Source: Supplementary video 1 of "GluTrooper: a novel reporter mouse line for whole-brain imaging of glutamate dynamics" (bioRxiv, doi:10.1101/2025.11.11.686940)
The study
The authors made a knock-in mouse line (GluTrooper) carrying the glutamate sensor iGluSnFR3 at the ROSA26 locus, expressed only after Cre recombination. They crossed it with Emx1-Cre mice, to target excitatory forebrain neurons, and test the sensor in brain slices and in living mice.

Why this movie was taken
It belongs to the ex vivo test of whether the sensor works in this line. It shows an acute brain slice from a GluTrooper x Emx1-Cre mouse; the text cites it for recording without mention of added glutamate (L- and D-glutamate are tested in other movies). iGluSnFR3 sits on the outer cell membrane and gets brighter when extracellular glutamate rises. There is a single panel in false colour, apparently dark purple for low and yellow for high signal; no colour key is given. Brain region, microscope, frame rate and duration are not stated, and the frames carry no clock or scale bar. The file repeats images: about 431 of 1722 frames are distinct.

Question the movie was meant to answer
Does sensor fluorescence in the slice change over time, and if so, where and in what pattern?

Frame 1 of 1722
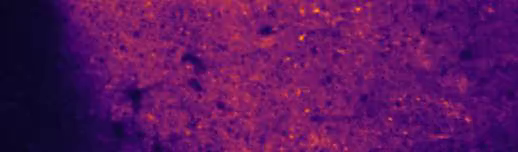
The tissue is a living forebrain slice in which Emx1-Cre has switched on iGluSnFR3, mainly in excitatory neurons. In other Emx1-Cre work, recombination also reaches some cortical astrocytes, so part of the membrane signal may be glial. Normally, axon terminals release glutamate from vesicles, it opens receptors on neighbouring dendrites, and astrocyte transporters clear it within milliseconds; the sensor, facing the extracellular space, reports what escapes into that space. With no glutamate addition mentioned, the recording asks whether the network's own release produces visible changes, and whether these stay local or spread.

The sensor fills the tissue as a nearly continuous mesh, as expected of neuropil, where fine axons and dendrites pack membrane densely. Small round gaps are probably cell bodies, whose interiors lack surface sensor, while the larger branching gap near the tissue margin is probably a blood vessel. The dark zone beyond that margin is probably bath outside the slice, although sensor-negative tissue is possible.

Fluorescence is moderate, strongest in a broad band inward from the margin, with scattered bright puncta. A single frame cannot separate glutamate level from sensor density, and the puncta could equally be clustered sensor or autofluorescence, so this serves as the starting reference.

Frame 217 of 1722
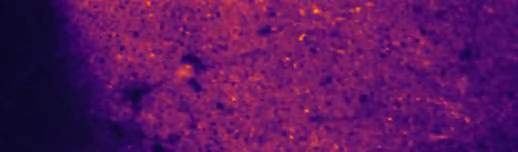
The slice is releasing glutamate on its own in brief, local bursts scattered over most of the field, nearly twenty in this stretch. Deep neuropil lit up first, then a patch near the slice margin and another beside the paired elongated gaps that may be vessels. A broad, soft-edged patch followed farther in, then a stronger, compact one and two weaker ones together. A compact patch now glows on the margin side of the same paired gaps. Most patches appeared within one or two new images and were gone a few images later, while the surrounding mesh stayed nearly steady, so these are separate events, with no sign of a spreading wave.

Each patch is wider than the small gaps taken as cell bodies, so it probably samples many synaptic contacts. Clustered terminals firing together could do this, as could a larger pulse from an astrocyte or damaged process; in other cortical imaging, of migraine-mutant mice, such glutamate "plumes" are linked to slow astrocytic uptake. The quick fading suggests that diffusion and transporters still clear glutamate here.

Most bright puncta have stayed fixed and lit, which favours sensor clusters or autofluorescence over release.

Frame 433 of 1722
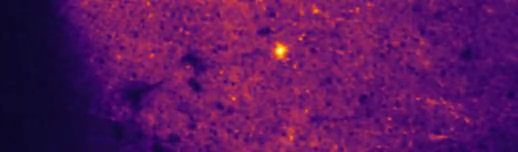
The slice keeps releasing glutamate in frequent, local bursts, and one site now stays on instead of clearing. After the patch beside the paired gaps faded, some twenty releases followed. Three lit almost together in separate places, a broad one rose just inward of the paired gaps, and a stronger one with a wide halo erupted nearer the margin and took longer to fade. Then a compact site farther in, at background until then, lit up within about two new images and has held a nearly constant level, brighter than any earlier burst, for about six.

A single pulse should spread and weaken over that time, as the other bursts did. Here the centre stays intense and the edge steep, so glutamate is probably still leaving a small source while diffusion and uptake carry it away at a matching rate. The signal is close to the top of the display range, so some variation could be hidden. A leaky damaged process, an astrocyte or a cluster of terminals firing repeatedly could do this; a single vesicle could not.

The scattered sites and steady surroundings still argue against a travelling wave.

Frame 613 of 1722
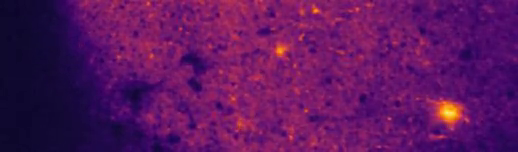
Two sites in the slice now release glutamate over long stretches, which the brief bursts did not. The compact source from the last note stayed bright, fell to about a fifth of its rise, relit at the same spot, held a second plateau, and is now waning. It kept its narrow profile without widening, so renewed or prolonged release balanced by diffusion and uptake fits best. A second spot, nearer the margin, brightened more slowly to a faint, lasting glow, then fired a strong, compact burst that cleared within a few images and left the glow weaker. A slow leak that ends in a larger discharge suggests a failing process or an astrocyte, although repeatedly firing terminals remain possible.

Meanwhile, brief bursts continued elsewhere, several of them strong, including one in neuropil beside the paired vessel-like gaps that had lit twice before. The largest has just erupted deep in the tissue beside sensor-bright strands, after almost no build-up. Its wide halo suggests more glutamate escaping than local uptake could immediately contain. The strands were already bright, so they may be labelled processes, but nothing shows they are the source. Neuropil between the active sites stayed steady, so no wave links them.

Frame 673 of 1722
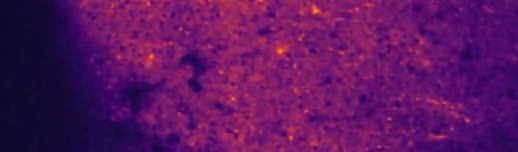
The slice has cleared its largest burst quickly, while the repeating site stays lit. The deep halo shrank inward to a small central remnant over a few images and was gone soon after, with no bright front moving out, as expected when diffusion dilutes a brief pulse below what iGluSnFR3 can detect and transporters, mostly on astrocytes, take it up. The sensor itself shapes this decay: in cortical slices expressing an earlier iGluSnFR, binding to the sensor slowed glutamate uptake [PMC7255799], so the fading is not a direct measure of clearance. The neighbouring strands kept their brightness afterwards, which favours sensor-rich processes over ongoing release.

The repeating site fades only slowly, still compact. Because the larger pulse vanished sooner, failed clearance across the slice cannot explain this persistence; continued low-level release is more likely, though locally weak uptake remains possible.

Near the slice margin, two neighbouring patches rose and cleared together while the deep remnant faded. They could share a source or an input, but one such pair may be chance. A small glow has now appeared around a fixed punctum nearby, probably a new local release. The neuropil between these sites stayed steady.

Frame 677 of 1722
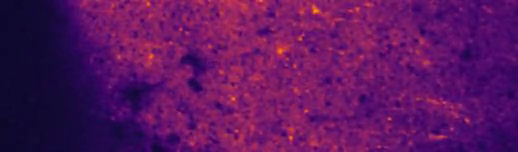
The slice is nearly unchanged over this very short step, which spans only about one new image. Near the margin, the faint glow around the existing punctum has weakened by about a third while the punctum itself stays lit. The drop is small but exceeds the flicker of the surrounding neuropil, and a rise and fall over so few images matches the brief releases seen elsewhere. Diffusion and uptake are probably already lowering glutamate there below what iGluSnFR3 can report. The lasting punctum fits a fixed sensor cluster or autofluorescence better than ongoing release.

The repeating site is still lit and compact, consistent with continued low-level release there, but one step is too short to show whether it is still fading. The deep strands also hold their brightness, with no sign of the large burst returning, and no new site has clearly lit up.

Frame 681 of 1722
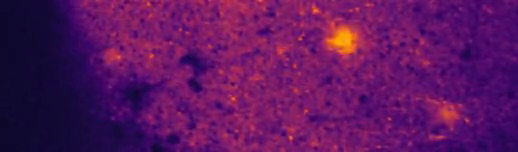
The slice releases glutamate at three separate places almost together. The largest burst fills neuropil that was at background one step earlier, engulfing small gaps taken as cell bodies. Its bright, lobed core within a dimmer halo suggests a strong pulse, shaped by an irregular source or by tortuous extracellular space. A weaker patch rises beside the deep strands, at the place of the earlier large burst, so that area releases repeatedly.

The third glow lies close to the slice margin, well away from the punctum whose faint glow has just faded, so it is a different source. It falls in neuropil that lit up early in the recording, and may be another recurring site. Meanwhile, the repeating site fades to about a quarter of its peak rise as release there wanes and clearance wins.

The intervening neuropil stays steady, so no wave links the three. Shared axonal drive could synchronise them, but bursts are frequent enough that such coincidences may be chance. The brief dim stage has nearly the final outline and may be blended video images, so the true rise time is unknown.

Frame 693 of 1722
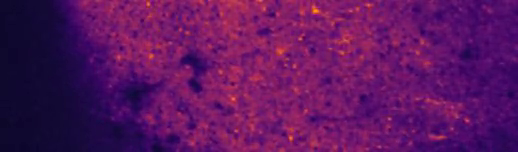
The slice clears all three glutamate bursts within this short interval, and no new site clearly takes over. The weak glow near the margin fades first and the deep patch beside the strands follows. The largest burst lasts longest: its core brightens slightly as its edges draw in, then the whole patch dims in place down to a faint, broken remnant. The brief central gain could be late release at the source, though blended video images could also produce it.

This order is what similar clearance everywhere would give, because a stronger pulse needs longer for diffusion and transporters to bring it below what iGluSnFR3 can report. The small gaps at the burst's edge turn dark again, supporting their reading as cell bodies whose surroundings had glowed. The remnant's fine specks are probably sensor-rich processes, perhaps with some residual glutamate.

The surrounding neuropil stays steady, so the near-simultaneous bursts recruited no visible wider activity.

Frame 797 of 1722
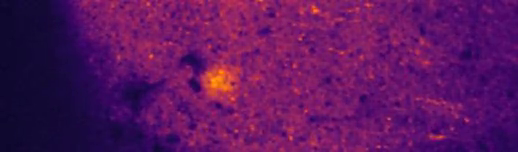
The slice becomes quieter, then releases a strong local burst of glutamate beside the two elongated, vessel-like gaps. First, the remnant of the earlier largest burst sinks into the background and the glow at the repeating site fades to a weak residue. Most of the remnant's specks vanish too, so residual glutamate explains them better than the fixed sensor-rich processes I favoured. Only two small, brief releases follow, one near where the largest burst had been and one near the margin, before the neuropil beside the gaps lights up from background without build-up.

The new burst is roughly round, as expected when glutamate diffuses outward from a small source. Its mottled core probably reflects uneven sensor-bearing membrane, while the vessel-like gaps and a small presumed cell body at its edge stay dark. The same neuropil lit up more weakly three times before, so this is a recurring site that can discharge at different strengths. Astrocyte processes usually line vessels, which makes a glial source possible, but clustered terminals or damaged tissue would fit equally well. Neuropil farther away stays steady, so release remains local.

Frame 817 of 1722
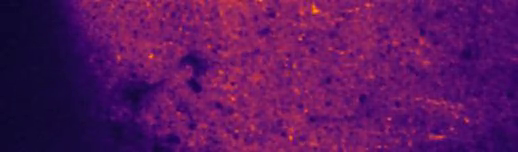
The slice clears the burst beside the vessel-like gaps in two phases and then falls quiet. First the outer halo draws in while a small part of the core, on the side facing the gaps, brightens further. The largest burst did much the same. Simple blending of video images would not easily raise the core while lowering the edge, so brief continued release near that spot is plausible, and the source probably lies off-centre, toward the gaps.

Most of the signal then collapses within about one new image, leaving specks that fade more slowly. The fast drop fits diffusion and uptake bringing glutamate below what iGluSnFR3 reports. The tail may be residual glutamate, slow sensor unbinding or video compression. A few weak specks persist, which fits locally denser sensor membrane and supports that reading of the mottled core.

The gaps keep their shape, no neighbouring neuropil lights up, and no new site appears, so this burst triggers no visible spread.

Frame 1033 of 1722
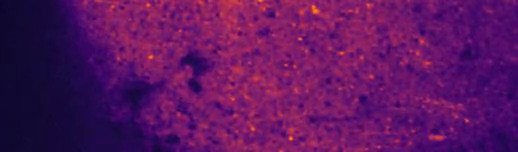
The slice keeps releasing glutamate in many brief bursts, about twenty in this stretch, most of them weak. They range from the dim rim to deep neuropil and often appear one or more at a time, so what changes is their strength more than whether the tissue is active. A broad patch deep in the tissue is the strongest. It lies where a weaker one had appeared earlier, and a spot near the margin that lit early in the recording also lights again. Such returns favour fixed release sites, although the sources stay unseen.

Several releases border the branching, vessel-like gap near the margin, one on its inward side and others in the strip of neuropil facing the margin. These light tissue that is normally dim, so the rim contains working sensor. Its low baseline therefore probably reflects sparser or out-of-focus sensor membrane, not a lack of it. Perivascular astrocytes could favour release here, but so could processes damaged when the slice was cut.

Nearly all fade within a few new images, so clearance by diffusion and uptake keeps working, and no release visibly recruits the surrounding neuropil.

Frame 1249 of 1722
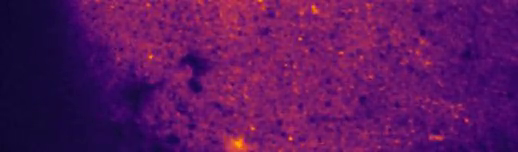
The slice releases about ten brief bursts of glutamate, first weak and scattered, then strong. Small patches come and go beside the branching gap, at the rim and deep in the tissue. A strong, round burst then erupts near the margin around a fixed bright punctum, where only a faint glow had appeared before, so this place probably releases repeatedly.

As that burst fades, a compact source lights at the edge of the imaged field. It holds a steady, moderate level for several new images before the halo suddenly widens in the current view. A single pulse would weaken as it spreads, so a leak balanced by clearance, followed by a larger discharge, fits better. Part of the patch probably lies outside the field, so its full size and source position are unknown. No large vessel-like gap adjoins the visible part, so release is not confined to vessel borders; clustered terminals, astrocyte processes or damaged tissue all remain possible.

The punctum inside the margin burst stays lit after the burst clears, again favouring a sensor cluster or autofluorescence. Neuropil farther away stays steady, so there is still no sign of spread.

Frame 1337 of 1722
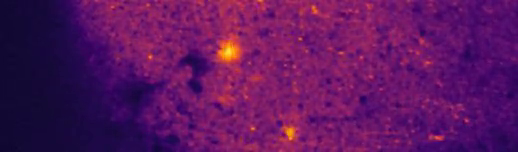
One site in the slice releases glutamate in steps, each larger than the last. The burst at the field edge first strengthens to a peak, then clears. A weak, compact glow then appears inward from the paired vessel-like gaps, jumps to a plateau, rises again, falls by about half, and finally erupts into a bright core with a halo more than twice as wide as before. Neuropil here also lit briefly early in the recording, so the place has released before.

The dip between steps argues against one steadily growing leak. Repeated discharges of increasing size from one small source, on top of a lasting leak, are more likely, each outpacing uptake for a time. The field-edge source also held a plateau before its largest burst, so the pattern is not unique. A failing damaged process or a swelling astrocyte could do this, as could repeatedly firing terminals.

Other places light briefly meanwhile, including neuropil around a distant fixed punctum and two soft patches inward of the gaps. Several sites are active together, yet the neuropil between them stays steady, so the widening halo looks like local diffusion, not a travelling wave.

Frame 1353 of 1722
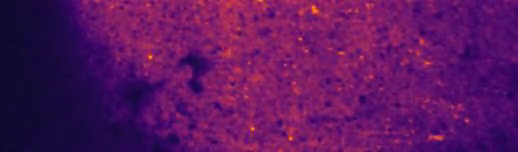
The slice shuts off this release and clears it almost completely. The site inward from the paired vessel-like gaps first peaks, its core and halo brightening together as release still outpaces removal. The halo then draws in around a core that holds its position, and the core itself fades to a weak remnant. The fixed centre fits one stationary source, with diffusion and uptake bringing the weaker edge below what iGluSnFR3 can report first.

Near-complete recovery after repeated, growing discharges shows that local clearance had been outpaced, not lost. This makes a permanently leaking process less likely, but a transient discharge from damaged tissue, an astrocyte or repeatedly firing terminals remains possible.

The weaker glow around the distant punctum drops much sooner, while the punctum stays lit, supporting brief release around a fixed bright structure. The soft patch near the gaps also weakens, so it was probably a small release too. Surrounding neuropil stays steady, and no new site clearly lights up.

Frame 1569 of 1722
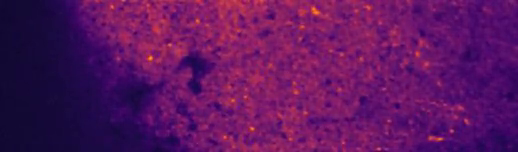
The slice goes on releasing glutamate in local bursts, about fifteen here, with a cluster of them in one region of deeper neuropil. Soft-edged patches light there one after another, at neighbouring but not identical places, and the last is among the strongest of the recording, with a bright core and a wide halo. Each clears before the next, and the tissue between them stays at background, so separate sources are more likely than spread. The strong burst lies over a faintly brighter patch. This could be denser sensor membrane, perhaps one labelled astrocyte's territory, which would make release easier to detect. Elsewhere, the field-edge site fires again more weakly, and small patches appear beside the paired gaps and farther in.

Late in the interval, puncta across the tissue dim, vanish or appear, and small presumed cell-body gaps sharpen near the margin. Such a widespread, lasting change probably reflects a slight focus shift or slice drift, not release. A mild brightening between the margin and the paired gaps in the current view is therefore uncertain. Puncta that change with depth still fit fixed structures.

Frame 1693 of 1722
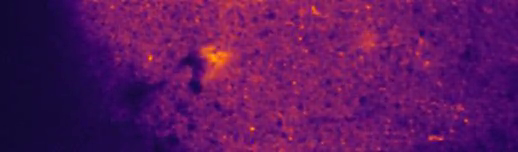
The slice releases glutamate on both sides of the paired vessel-like gaps within this interval. The mild brightening on their margin side grows at once into a strong burst and clears within a few images, so it was the start of release, not refocusing. Weaker bursts follow near the margin, at a spot that has now lit in several intervals, and at the far edge of the field. Then a compact spot lights against the inward side of the gaps, holds for a few images, eases slightly, and erupts into the broad glow now in view. Steady release before a larger discharge was also seen at other sites.

Neuropil close by on this side has lit in several earlier intervals, so recurrence in the area is convincing, although one shared source is not shown. The glow is angular, with a tail along the gap's flank, unlike the rounder bursts. Glutamate may be following neuropil or glial processes around the vessel, or leaving an elongated source. It also lights the inward part of the upper gap, which probably holds sparse sensor membrane, perhaps labelled astrocyte endfeet, or has glowing tissue above or below it.

A weaker, soft patch rises almost together with it in deeper neuropil where others appeared earlier. The tissue between stays steady, so spread is unlikely.

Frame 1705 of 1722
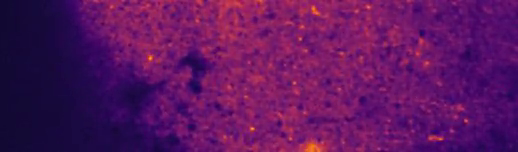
The slice clears the burst beside the paired vessel-like gaps, then releases glutamate at a separate site on the edge of the imaged field. The first burst dims in place: its lobes and the tail along the gap weaken together and keep their angular outline, whereas several earlier bursts drew in toward a core. This favours an elongated or multi-part source, or glutamate held along particular processes, over spread from one point, although video compression could preserve such streaks. Most of the signal goes quickly and a few flecks linger, as diffusion, uptake and sensor unbinding would allow. The inward part of the upper gap darkens again and a small presumed cell body reappears within the former glow, so both had been masked by glutamate signal in or around them.

The soft deeper patch fades sooner, as expected of a weaker release. The edge burst then appears without visible build-up, probably partly outside the field. The neuropil between stays steady, so this is probably an independent release, not spread.

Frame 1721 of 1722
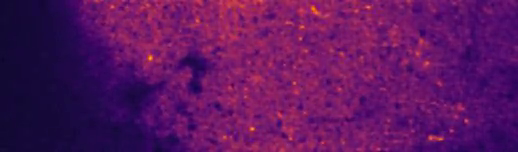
The slice clears its last glutamate burst and ends at baseline. The patch at the field edge holds its strength briefly, then collapses within one or two new images to at most a few faint flecks. A drop this fast fits release stopping while diffusion and uptake remove what is left, although part of the patch lay out of view. No neighbouring neuropil lights up afterwards, no new site appears, and the fixed puncta stay lit, as expected of sensor clusters or autofluorescence.

Across the movie, sensor fluorescence does change over time, as roughly 140 local bursts that vary in strength. Most last only two or three new images, a few sites stay lit far longer, and several places fire repeatedly. Nearly all clear fully and none visibly spreads as a wave, so clearance still works in this slice. The images appear to be matched to one overall brightness, so a uniform rise or fall across the tissue would not show. The movie cannot identify the source: terminals firing together, astrocytes and damaged processes all remain possible. Blocking action potentials or vesicle release would help separate them, and without a known frame rate the true durations stay unknown.

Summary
Excitatory neurons in the slice, possibly with some astrocytes, display iGluSnFR3 on their membranes, so neuropil brightens when extracellular glutamate rises locally. With no added glutamate mentioned, about 140 patches brightened and faded, and more than half of the images contain at least one. Most rose within one or two new images and cleared in a few. A few sites behaved differently. One lit before frame 433, dipped, relit and waned slowly past 673, and another glowed faintly before bursting just before 613. The deep burst at 613 was gone by 673 and the place lit again at 681, with two other sites. A burst beside the paired vessel-like gaps at 797 cleared by 817. The field-edge site held a plateau before widening at 1249, and a site inward from the paired gaps released in growing steps up to 1337, then nearly cleared by 1353. Strong bursts followed near 1492, 1573 and 1693, with a last one at 1705, and the tissue ended near its usual level at 1721. Diffusion and transporter uptake probably produced the clearance, with sensor binding shaping the decay. No wave was visible. Real durations are unknown.

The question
Yes, sensor fluorescence changes over time, as frequent local bursts of differing strength and persistence, scattered over the field, with several places lighting repeatedly. Frames 433, 613, 681, 797, 1249, 1337, 1693 and 1705 show bursts; 693, 817, 1353 and 1721 show recovery. Even in the busiest image, lit areas covered only about 3% of the tissue, and the neuropil between sites stayed steady, so the pattern is local, without a visible travelling wave.

The movie answers where and in what pattern clearly within this field, but timing only partly, because there is no clock and images repeat. It cannot show tissue-wide changes: overall brightness is almost constant and the background dims slightly when bursts are large, as if each image was matched to the same brightness. Another movie of the study does show a tissue-wide rise and fall. That the bursts report glutamate is likely but untested here, without a glutamate-insensitive sensor control. The source remains unidentified.

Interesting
1. Release returns to the same places more often than random placement over the tissue predicts. One spot near the margin clearly lit several times (including frames 46, 955, 1324 and 1600), and one beside the paired gaps lit at 73, 223, 454 and 797. This suggests local hotspots in terminals, astrocytes or damaged processes. Confidence is high for recurrence but low for a vascular link: separate sites near the paired gaps were not clearly more common than chance, and the branching gap lies in the busy margin. Map events against vessel and astrocyte labels, and block action potentials or vesicle release.

2. Several sites held a steady, compact glow before a larger burst: before 604, 1249, 1337 and 1693. A leak balanced by uptake, then a bigger discharge, would fit a failing process or an astrocyte. Confidence is high for the pattern, low for the cause. Add a viability dye and calcium imaging of neurons and astrocytes, with faster raw recording.

3. Between frames 1 and 1721, the two vessel-like gaps gradually became nearly continuous, one small gap lost contrast by 673, and the dim rim widened; puncta also changed across the field near 1534. Slice drift or a focus change is most likely; swelling or tissue deterioration could contribute, and brightness matching hides bleaching. Confidence is high for the change, low for its cause. Record z-stacks with a structural dye and viability marker, and compare burst rates with depth and slice age.

